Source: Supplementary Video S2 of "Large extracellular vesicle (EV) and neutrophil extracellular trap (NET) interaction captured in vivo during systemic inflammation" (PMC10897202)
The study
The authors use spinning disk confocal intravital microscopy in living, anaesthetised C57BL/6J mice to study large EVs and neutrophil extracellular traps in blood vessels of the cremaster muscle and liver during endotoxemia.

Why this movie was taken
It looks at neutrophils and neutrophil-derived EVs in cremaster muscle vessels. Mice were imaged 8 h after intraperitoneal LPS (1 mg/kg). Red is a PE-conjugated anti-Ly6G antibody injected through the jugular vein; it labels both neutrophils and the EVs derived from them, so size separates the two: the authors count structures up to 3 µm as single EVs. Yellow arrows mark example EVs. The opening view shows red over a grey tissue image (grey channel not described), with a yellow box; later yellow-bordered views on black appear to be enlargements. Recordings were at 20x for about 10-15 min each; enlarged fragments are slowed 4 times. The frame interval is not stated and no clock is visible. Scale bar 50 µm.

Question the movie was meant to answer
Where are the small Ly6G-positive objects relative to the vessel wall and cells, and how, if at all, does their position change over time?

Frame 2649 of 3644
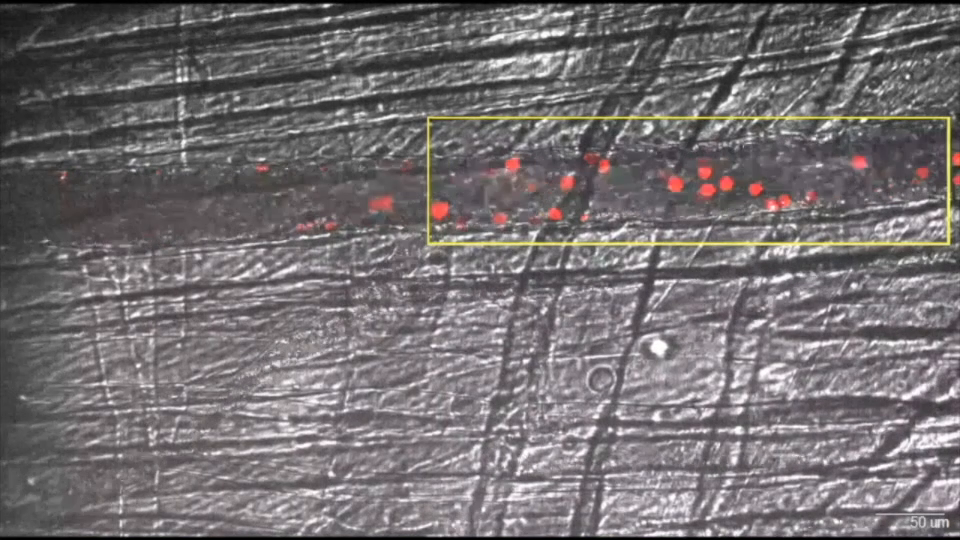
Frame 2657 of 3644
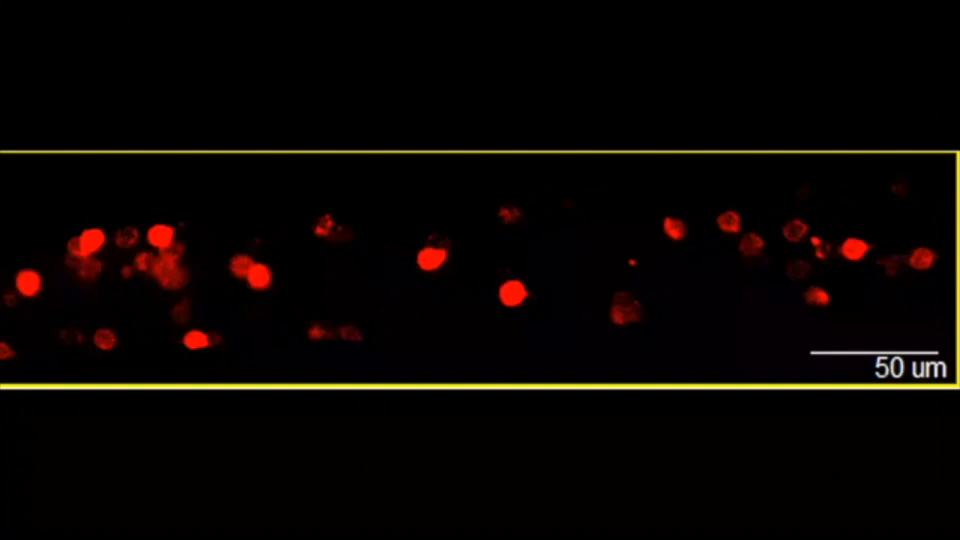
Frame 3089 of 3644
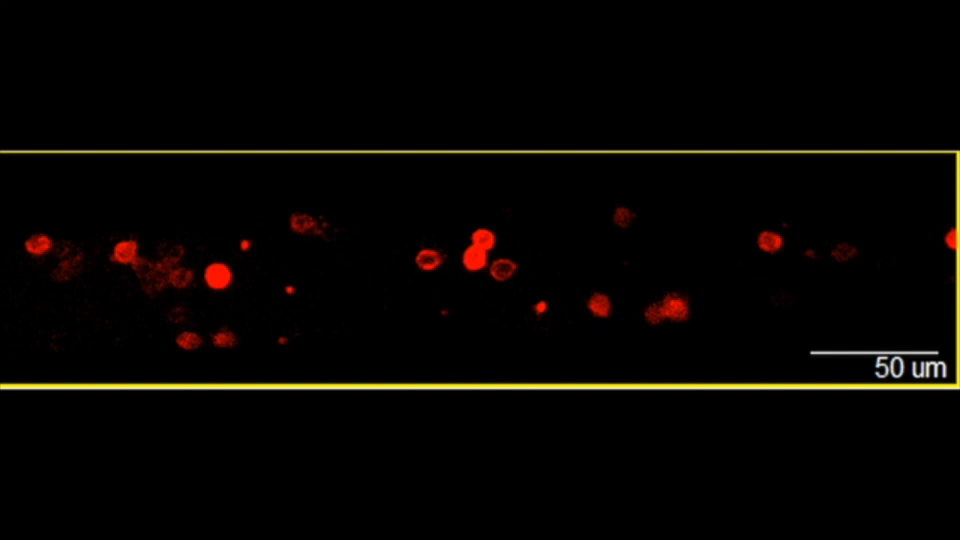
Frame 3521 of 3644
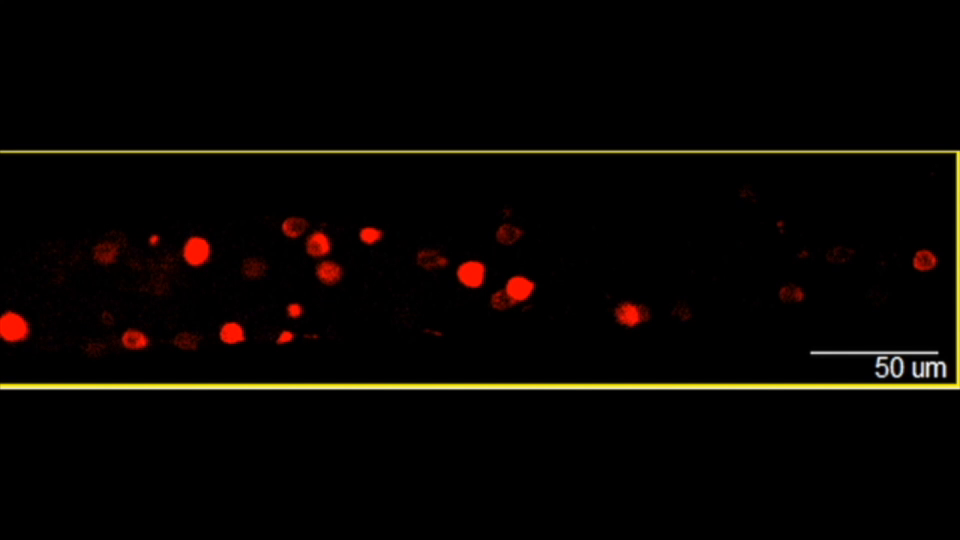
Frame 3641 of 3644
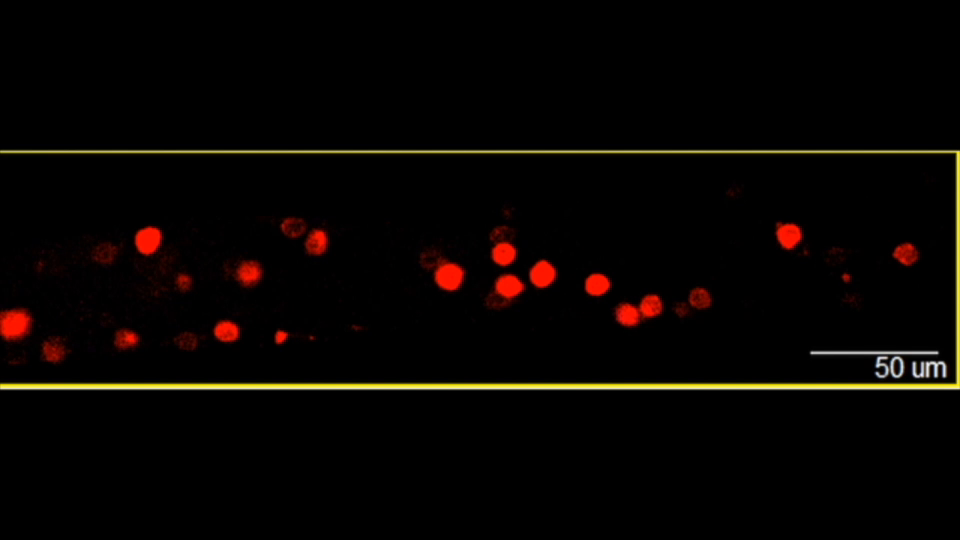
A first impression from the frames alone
A second small Ly6G-positive object creeps to a stop at the spot where an earlier EV is already held, with a third behind it. Seen: one small object slows and is parked at the lower margin from about 2956, fading in place through 3445. By 3249 a brighter one lies roughly 20 µm upstream. It closes in shrinking steps (3347, 3445, 3521, 3543) and ends on the first object's position within about 1–2 µm (3641). A fainter third follows at 3249–3445. My notes recorded the overlap but not the ordered approach to one site. Inference: captured EVs may cluster because the wall has a sticky patch, because EVs bind each other, or because an unlabelled platelet, fibrin or DNA strand lies there. Slow flow in the lee of the neighbouring neutrophil could also do this. Clustering would affect EV counts, since merged EVs could exceed the 3 µm cutoff.

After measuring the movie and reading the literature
Tethered neutrophil fragment rolls onto a stuck vesicle
In one event in an inflamed mouse muscle vessel, a small neutrophil-labelled body trailing a thin thread creeps along the wall, meets a vesicle already stuck there and nearly stops beside it; the supposed third vesicle is the far end of its thread.

This is one event in one vessel. Depth, thread composition and the cause of slowing could not be tested.

The first reader saw a real encounter but misread its parts. In recording 3 a small Ly6G-positive object, A, skips along the lower margin, pausing where dim adherent cells lie, and parks at x 281 by frames 3040-3060. It then stays within about 2.5 px and does not fade; its dimming came earlier, as it moved towards the wall.

A brighter body, B, arrives at flow speed and brakes near x 342 at frame 3228. A thread then appears behind it, ending in a dot. That dot is the reader's "third object". The line joining it to B stands above control lines in 37 of 40 measurable images; other compact bodies in the recording show an upstream tail in 6 of 255 body-images, no more than the 9 of 255 on the downstream side. The thread lengthens from 6 to 11-12 µm. It resembles the Ly6G-visible membrane tethers of rolling neutrophils, about 10 µm long and sometimes beaded (PMC4928115), which can break off as elongated structures (PMC8230032). B is only about 3-4 µm wide against 8-9 µm for a neutrophil, but it is saturated, and a whole cell partly in focus is not excluded.

B creeps, surges as its thread lengthens, touches A at about 3501, shifts from upstream to beside it, and slows about threefold after 3543. Two-spot fits show A still in place with B 2.2 µm away on the lumen side. So B lodges beside A, and still drifts slightly at the end.

Several measurements speak against A as the sole brake. B kept its speed for about 40 frames after contact; the rear dot stopped at the same time as B slowed; the downstream neutrophil slowed by nearly half. B and C do not move in lockstep image by image. A sticky patch is possible, though two neutrophils crossed the site without stopping on it. The lee explanation fails because the held neutrophil is downstream. The authors found no NETs in this muscle; platelets are unlabelled here.

In S1 a held spot gains neighbours 7-8 µm away without contact, a weak parallel. The paper reports EV rolling and adhesion, treats objects above 3 µm as aggregates and plots them in liver, so the counting worry is largely anticipated. Left as new is one example of a tethered, EV-sized body resting against a held vesicle, to be checked in raw z-stacks with platelet and membrane labels.

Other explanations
1. Tether catches: C becomes immobile as B slows, with spacing near its maximum. AGAINST: C had slipped along before; spacing had already reached 12.3 µm at 3501 without stopping B. About 30%.

2. Sticky patch, or unlabelled platelet, fibrin or DNA. FOR: A and B both paused near x 342 and ended near 281; a late streak stopped near 355. AGAINST: two neutrophils (about 3039 and 3207-3221) crossed A's site without stopping on it, although both slowed just downstream. The paper reports no NETs in cremaster; Fig. S5 shows platelets present, unlabelled here. About 25%, not exclusive.

3. Flow change near the neighbour. The held neutrophil is downstream, so the site is not in its lee. Slow flow upstream of it, or general slowing, is possible since it slows from 0.71 to 0.36. About 15%.

4. B is a whole neutrophil partly in focus with an ordinary tether. FOR: width over 3 µm, saturation. AGAINST: partly focused cells here look dim and wide, B stays compact and bright. About 25% for identity.

5. Overlap in projection only: A and B 2.2 µm apart in the image, depth unknown. About 20%.

6. Drift, codec or identity swap: A is fixed to about 2.5 px, duplicates removed, B followed image by image. About 3%.

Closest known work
PMC4928115 (opened in passages), nearest: rolling mouse neutrophils make rear tethers averaging 9.8 µm in side view, some with grape-like beads, also visible with Ly6G antibody; breaking gives microjumps. Same: length, label, rear position. Differs: whole neutrophils on P-selectin in a flow chamber.

PMC8230032 (opened in passages): review; tethers form in vivo and may break, leaving ENDS that recoil to spheres in about 4 h. Differs: no vesicle-sized body rolling on its own tether or meeting a held vesicle.

PMC10897202 (source, opened): EV rolling, adhesion and >3 µm aggregates, but not assembly of a pair over time.

PMC6825169 (not opened, abstract): EV integrins and platelet adhesion under flow; topic only.

Left as new: one in vivo example of a tethered, EV-sized body coming to rest against a held vesicle. Seven searches (open papers, titles and abstracts only) found no such report; the original ENDS paper was not returned.

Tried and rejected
Drift as the cause: rejected, A moves about 2.5 px while B moves tens of px. Fading in place: rejected. B replacing A: rejected by two-spot fits. Lee of the neighbour: rejected on flow direction. Stopping at first contact: not supported, B kept its speed until about 3543. B and C stepping in lockstep: not supported, step correlation only 0.11, although mean speeds match at 3298-3473. Frequency of threads from elongated-object detection was spoiled by the scale bar and not used; the tail test in a check replaces it. No randomised stopping-point test: one post hoc event. Two other pairs viewed in recording 3: the spot near (785,226) becomes two dots about 3 µm apart by 3501 without a visible arrival; the spot near (808,252) is probably one object.

